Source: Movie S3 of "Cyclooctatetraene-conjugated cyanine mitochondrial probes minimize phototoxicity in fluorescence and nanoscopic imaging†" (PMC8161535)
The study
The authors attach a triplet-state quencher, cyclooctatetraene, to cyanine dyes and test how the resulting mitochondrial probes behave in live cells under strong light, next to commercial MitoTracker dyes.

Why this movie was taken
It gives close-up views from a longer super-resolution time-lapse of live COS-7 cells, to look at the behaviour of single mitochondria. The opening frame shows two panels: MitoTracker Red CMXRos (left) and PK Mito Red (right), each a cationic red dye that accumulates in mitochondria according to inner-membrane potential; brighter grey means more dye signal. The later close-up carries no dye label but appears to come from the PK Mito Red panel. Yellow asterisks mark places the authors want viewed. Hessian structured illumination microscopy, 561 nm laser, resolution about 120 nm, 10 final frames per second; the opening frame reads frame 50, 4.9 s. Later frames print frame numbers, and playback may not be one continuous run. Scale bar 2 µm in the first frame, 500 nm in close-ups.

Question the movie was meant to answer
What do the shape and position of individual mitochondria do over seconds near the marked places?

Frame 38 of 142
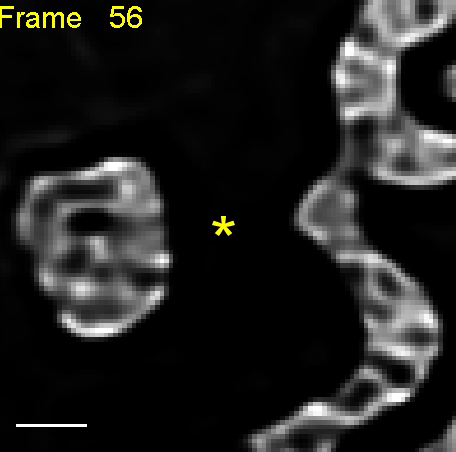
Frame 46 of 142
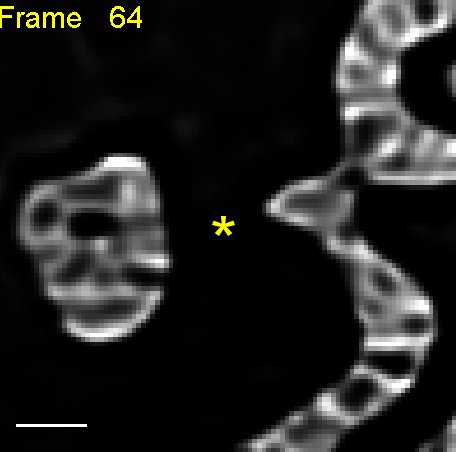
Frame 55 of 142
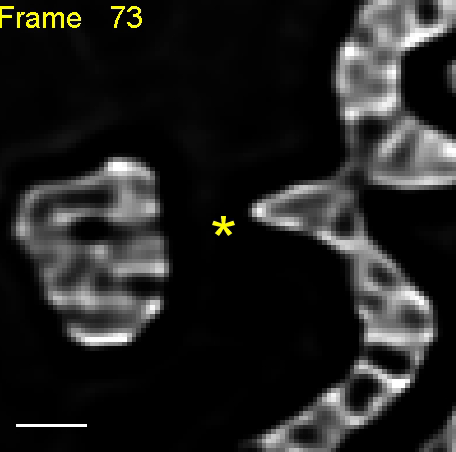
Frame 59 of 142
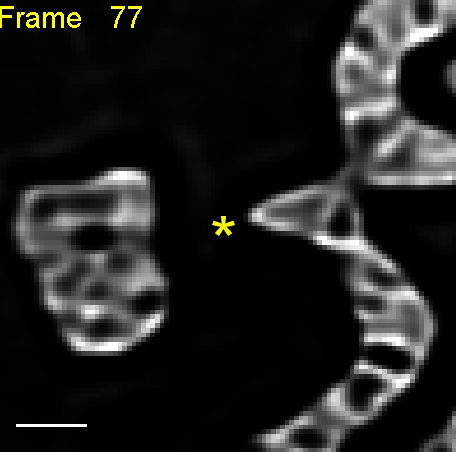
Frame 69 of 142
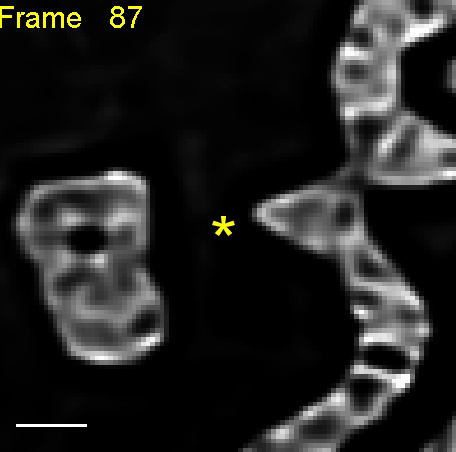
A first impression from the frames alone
A beaded constriction is drawn into a cone and ends as smooth tubule instead of returning to a bead. Seen: the round bead sharpens into a cone, holds, slips back in stages, and by frame 142 is a low smooth bulge whose brighter neck has merged with the bend. The dim neck persists. Established: a bead with necks could be read as a division intermediate. Inference: a sideways pull may recruit membrane and cristae from one side and erase a constriction, so transient pulling could oppose pearling or abort a division site. This is one event with no division marker.

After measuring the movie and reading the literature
A tugged mitochondrial bead loses its lower pinch
In one recording, a small bead on a living cell's mitochondrion is drawn out into a cone and slips back with one of its two pinches gone, but all four narrow places measured there also widened, most of them with no visible sideways pull at the time.

What could not be tested comes first. This is one bead in one cell, with no light-dose control, no Drp1 or ER label, no 3D view and no manipulated pull. Cause is therefore untested. The available check, whether narrow places without a pull also open, came out partly against the first reader.

The event itself is real. A smooth, crista-poor bead sits between two narrow necks on a winding mitochondrion. It is drawn about 0.45 um sideways into a cone over about 2 s, holds for about 4 s and slips back. It does not return to a bead. The brighter lower neck widens from about 140-170 nm to 530-560 nm, and stripes appear in the former bead. The dim upper neck is still there but has also widened, from about 60-115 to 230-260 nm.

The parent recording, Movie S2, gives before and after. In the five seconds before the pull the lower neck was not opening; afterwards it stayed near 600 nm for over 80 s. It is not a passing tilt or a bead about to re-form.

Four of four narrow sites measured in S2 widened, in two mitochondria. Two of them, tails, had no visible side pull. The upper neck opened at about the same rate during the pull and after the cone had gone, roughly 12 nm/s. Plain tube also widened, and reticular background signal rose, which the authors take as early damage in their MitoTracker panel. Opening is thus not specific to the pulled site.

One result still favours the pull. From printed 30-50 to 150-165 the lower neck gained about 340-360 nm at all five thresholds, against 100-170 nm at the others where the measurement is stable. In fold terms, however, the upper neck matched it, and at two thresholds the same-mitochondrion tail came close, though that measurement is unreliable. A local contribution is possible, not established. Lasting membrane recruitment is not shown: area rose and fell back, with no gain in signal. Nothing marks this as a division site.

The paper reports tip extension and retraction, and Fig. 4B shows this bead, but it does not discuss the necks; Figs S7 and S8 do not change that. The nearest known result is reversible inner-compartment beading. Retracting pulled tubules are also known. What is left as new is a single bead whose neck opened during a side pull. Pulling beads mechanically at low light dose, beside untouched ones, would test it.

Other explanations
1. The pull itself opened the lower neck, by moving the cone base or drawing membrane and cristae in from one side (about 30%). For: timing; fastest absolute opening at five of five thresholds; stripes in the bead by eye. Against: 1 event; widening continued through release; 2 sites without visible pull also opened; in fold terms the upper neck matched it (2.1-3.4x against 2.4-3.2x); no lasting gain of area or signal. Untested: perturbation of the pull.
2. Aborted division site (about 5%). For: necks near the resolution limit. Against: no split seen. Untested: no Drp1 or ER label.
3. Reversal of spontaneous pearling (about 5%). For: bead, necks and later smoothing fit published reversible beading. Against: 1 bead, onset not seen, no periodic series.
4. Tilt, focus or threshold artefact (<3%). For: 2D, enhanced contrast. Against: wide state lasts to printed 1000; the gain is the same at five thresholds.

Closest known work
Nearest: PMC5472732 (passages opened): spontaneous, repetitive, reversible beads-on-a-string constriction of the inner compartment. Same: constrictions relax without division. Differs: Ca-driven, neurons and other lines, no side pull. Left as new: one bead whose neck opened during a side pull, with cause untested.
PMC13627768 (passages opened; review): pearling often reverses and is linked to membrane tension. Differs: recovery is not triggered by a pull.
PMC11853634 (passages opened): light with red dyes causes reversible beading in fibroblasts. Differs: here necks open under light.
PMC7478960 (passages opened): KIF5B-driven tubules extend and retract. Differs: no constriction loss in the passages read.
PMC10998583 (passages opened): pulled tubules retract or divide; force drives fission, opposite to the proposed rescue.
PMC5679753 (listing only): mechanical force induces fission.
A paper on membrane tension and reversed constrictions is recalled only; search 33 did not find it.

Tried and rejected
Long-tube neck near the branch: width jumps between about 130 and 370 nm because the path crosses merging mitochondria; discarded. Same-mitochondrion tail: unstable before printed 30 and at thresholds 0.35-0.4 (128-138 nm at printed 30-50), where its gain is +251 to +303 nm. If those values were right, the lower neck's lead would shrink to 1.2-1.4x; I treat them as dark crista gaps breaking the mask, but cannot prove it. Second mitochondrion's tail fails at 390-410 for thresholds 0.35-0.4. Single-frame fold changes made the lower neck look clearly fastest; grouped frames do not support that in fold terms, so the claim is now absolute gain only. Thread at the cone tip: a reticular strand lies near, attachment not resolved. Membrane recruitment by signal: no lasting gain. The MitoTracker panel forms constrictions, but is another dye with heavy damage, not a matched control.

